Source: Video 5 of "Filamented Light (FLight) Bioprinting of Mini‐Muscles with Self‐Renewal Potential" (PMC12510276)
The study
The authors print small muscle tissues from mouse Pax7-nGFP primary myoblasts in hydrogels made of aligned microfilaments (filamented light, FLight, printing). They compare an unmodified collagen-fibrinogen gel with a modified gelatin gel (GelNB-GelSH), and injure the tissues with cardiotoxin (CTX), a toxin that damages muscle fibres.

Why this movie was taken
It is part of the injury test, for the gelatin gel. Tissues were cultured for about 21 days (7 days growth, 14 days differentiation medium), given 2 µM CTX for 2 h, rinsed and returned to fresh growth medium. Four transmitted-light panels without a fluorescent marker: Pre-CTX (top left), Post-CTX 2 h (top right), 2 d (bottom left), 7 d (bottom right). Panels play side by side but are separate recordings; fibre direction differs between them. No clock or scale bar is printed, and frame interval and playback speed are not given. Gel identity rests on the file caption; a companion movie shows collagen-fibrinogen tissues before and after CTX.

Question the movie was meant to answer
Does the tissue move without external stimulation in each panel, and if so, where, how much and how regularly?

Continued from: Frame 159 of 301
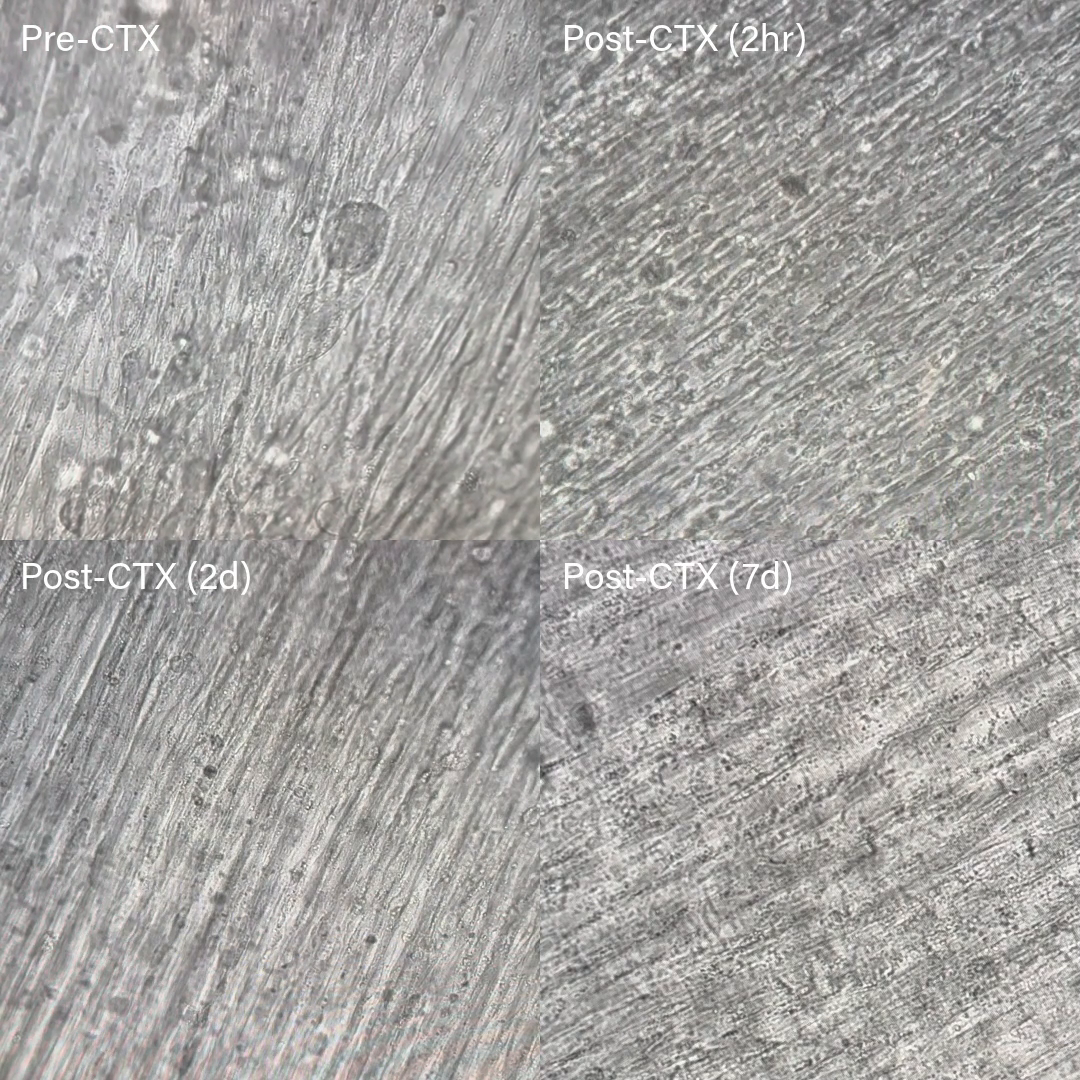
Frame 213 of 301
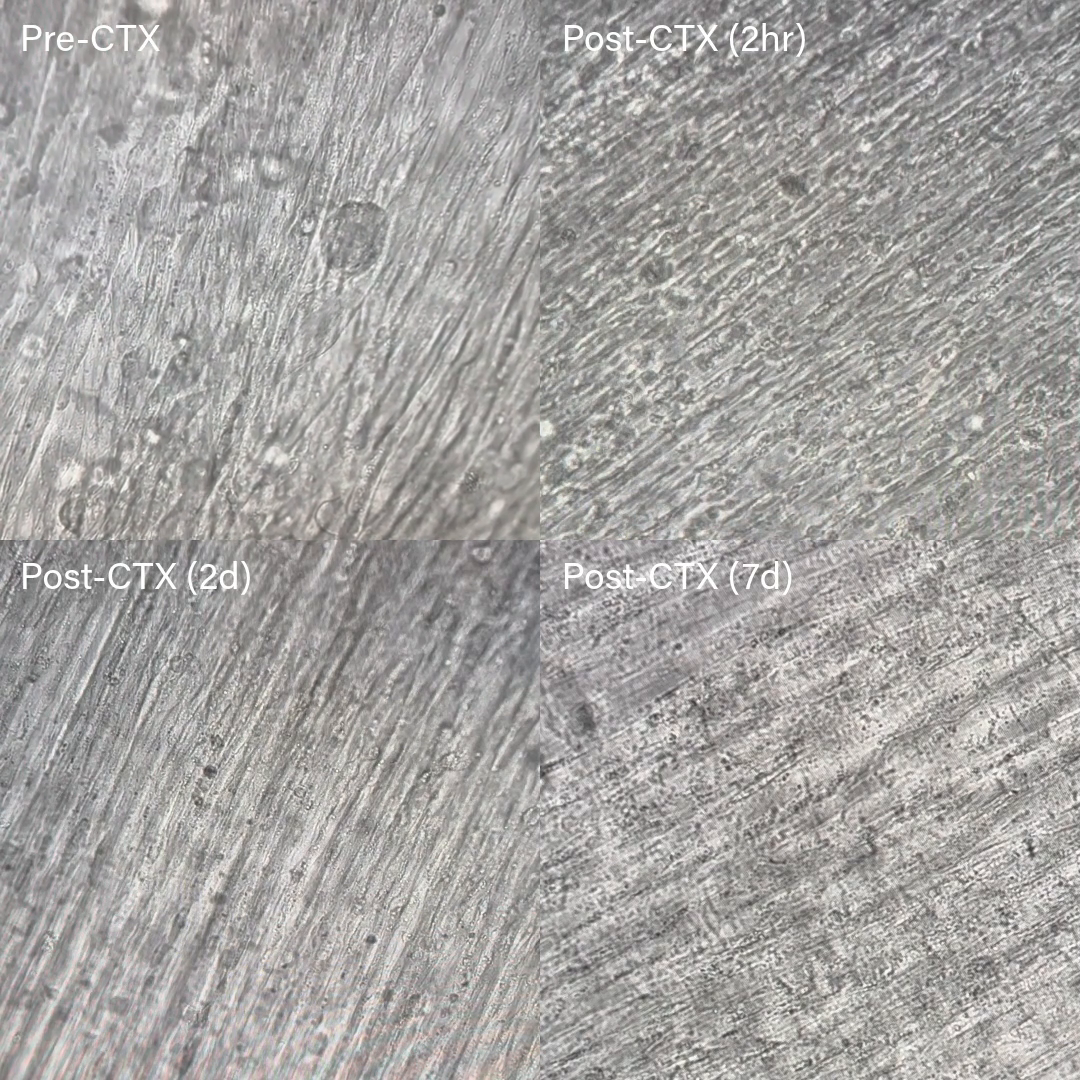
Before toxin, the first bundle contracts seven more times with unchanged spacing. The second bundle contracts twice, near frames 171 and 193, now a little less often than before. Near frame 192 the two coincide and the large rounded body makes another of its largest reversible excursions. A steady group beside a slowing one suggests that each is paced by its own membrane excitability, though the movie reports neither voltage nor calcium.

The 7-day tissue is quiet for this whole interval: its contractile band does not twitch. Its pauses are thus far longer than those of the uninjured bundles. The 2-hour and 2-day tissues also stay still; the broken segments at 2 hours and the long strands at 2 days show no shortening along the fibre axis. Two-day strands therefore have aligned structure without visible spontaneous activity.

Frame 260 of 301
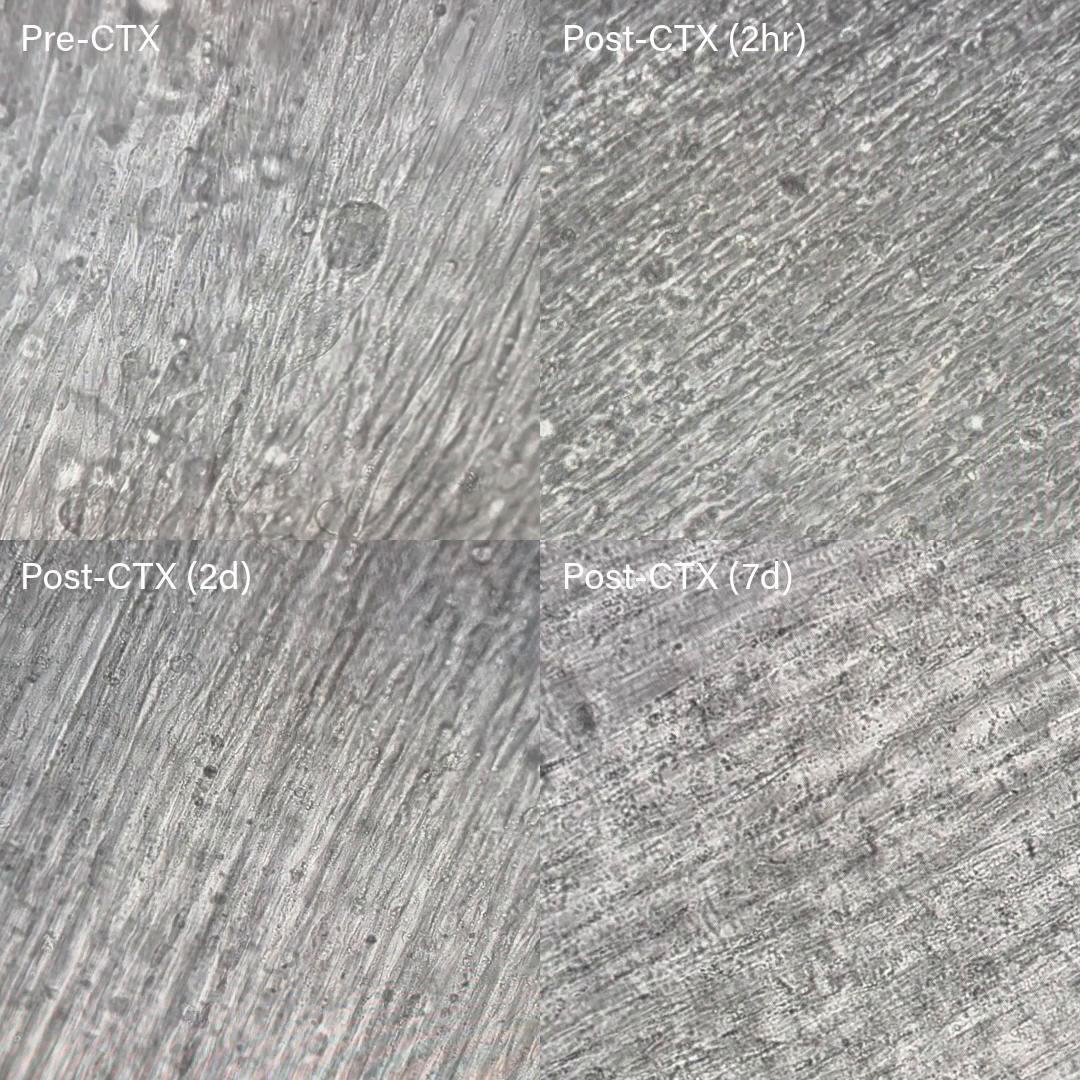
Before toxin, the first bundle twitches six times, still about every eight frames. The second contracts near frame 218 and then not again until frame 258, the longest pause it has shown, while its neighbour keeps time. This makes a single shared pacemaker unlikely. At the current frame the second bundle is just relaxing from that contraction, and the slight sideways shift of the large rounded body is the end of the same pull. The body's changes of outline are small beside its displacement.

At 7 days, the band of strands contracts a fourth time, near frame 245, after about 100 quiet frames. Its size, place and twitch-like course match the earlier ones, so what is sparse is the triggering and not the stroke. The 2-hour and 2-day tissues show no local contraction; a jump in texture near frame 251 affects every injured tissue at once and is an encoding refresh.

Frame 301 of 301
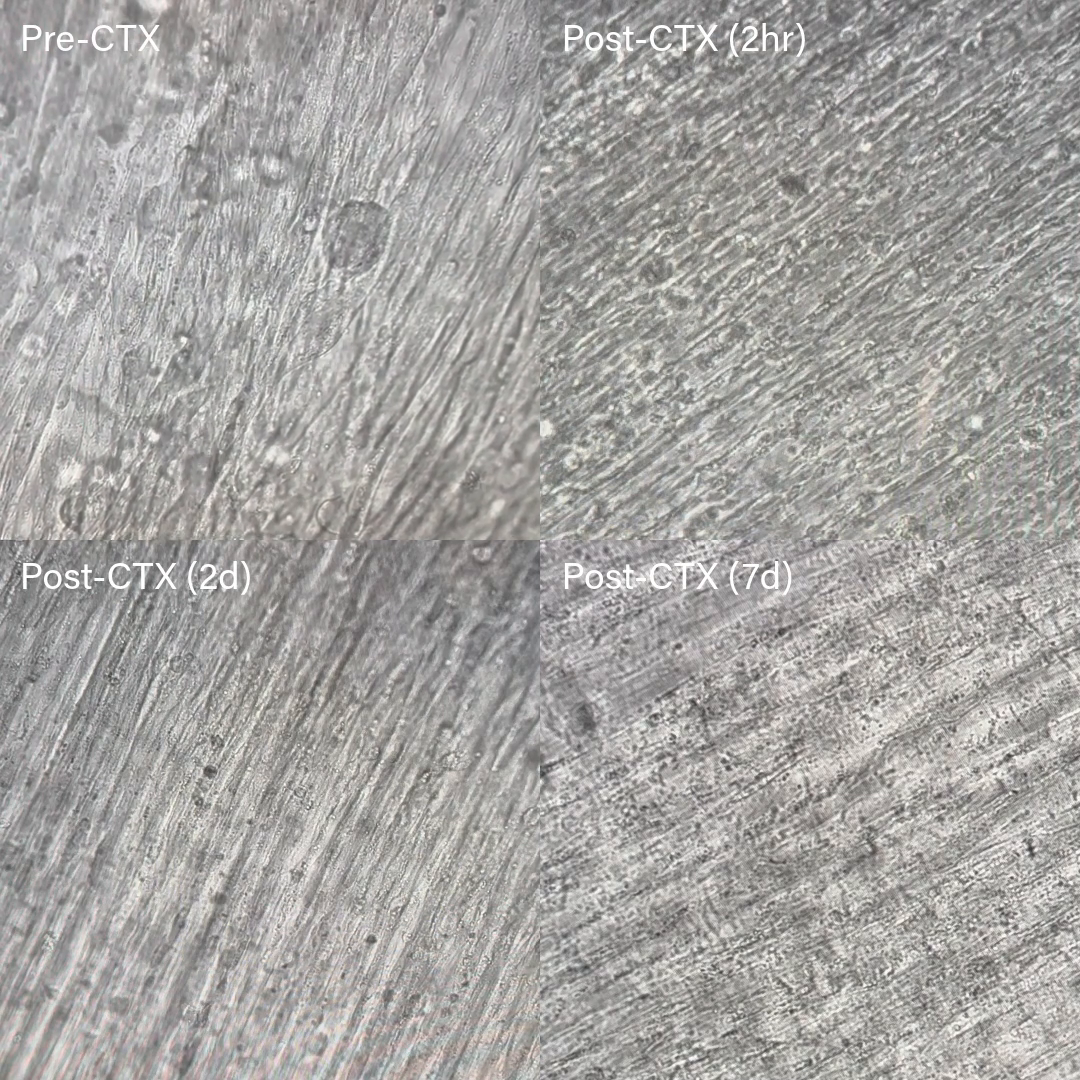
Before toxin, the tissue ends the recording during another contraction. The first bundle has twitched five more times in this interval and is shortened again now, drawn along the fibre axis by about 5% of the large rounded body's width. The second bundle contracted near frame 287, together with the first, and displaced the body strongly before both relaxed. The steady bundle has kept its pace from start to end without fatigue or contracture, while the second has become slower and less regular.

At 7 days, the contractile band stays at rest through this interval, which fits its long pauses. The 2-hour and 2-day tissues end without having shown a contraction. The fibres at 7 days may have regenerated or survived; the recordings cannot tell which, and the still regions may hold myotubes that are inexcitable, resting or not yet mature. Stimulation or calcium imaging would separate these.

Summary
Fused mouse myotubes can twitch unprompted when depolarisation releases stored calcium and sarcomeres shorten; cardiotoxin breaks this chain at the sarcolemma. Before toxin, the tissue twitches from the first frames to the last. Two bundles in series pull toward a meeting place beside the large rounded body and relax fully each time. At 2 hours, the tissue is broken into short, refractile segments and does not contract. At 2 days, long strands are visible but no contraction. At 7 days, one band of strands contracts four times while the tissue around it stays still. Spontaneous activity is therefore present at 7 days, locally and sparsely, but whether those fibres regenerated or survived is unknown. In engineered rat muscle, contractile force was lost after cardiotoxin and recovered to about a third by 7 days, and this needed dividing cells (PMC6996344). Elapsed time is unknown because no frame interval is given.

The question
Before toxin: yes. One bundle twitches 38 times, every 7.8 ± 0.6 frames, by about 5% of the rounded body's width (up to about 10%). The opposite bundle contracts 14 times, first every 17 to 20 frames, later with pauses of up to 40. Two places about 400 pixels apart, one in each bundle, approach by up to about 2.5% of that distance. At 2 hours and 2 days: no local stroke was found by a measurement that clearly detects the 7-day twitches; there is only slow drift of about a pixel or less. At 7 days: yes, in one narrow band, near frames 28, 75, 145 and 245. The band shortens by just under 1%, and the gaps lengthen from about 47 to 100 frames. Rates can be compared between panels only if they play at the same speed. These are single fields, so activity elsewhere in the still tissues remains possible.

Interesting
1. Before toxin, the two bundles keep different rhythms and drift in and out of step, with the largest movement when they coincide. They are probably separate excitable units coupled mechanically through the gel. Confidence is high for the two rhythms, moderate for the cause. Calcium imaging of both bundles, with a myosin inhibitor to remove mechanical coupling, would test this.

2. At 7 days, the twitch is stereotyped in size and place although it is rare. Triggering, rather than the ability to shorten, may limit this strip, and its silent neighbours may be immature or inexcitable. Confidence is moderate. Electrical stimulation with calcium imaging would show which strands can contract, and labelling newly fused nuclei would tell regenerated from surviving fibres. The companion movie of collagen-fibrinogen tissue moves over broader regions at 2 and 7 days, but one field per condition cannot establish a gel effect.

3. Alignment persists at 2 hours although the strands are fragmented. Gel filaments or residual basement membrane may keep a template for later fibres. I am confident of the alignment, but not of its cause. Staining laminin, myosin and the gel in the same region before and after toxin would separate them.

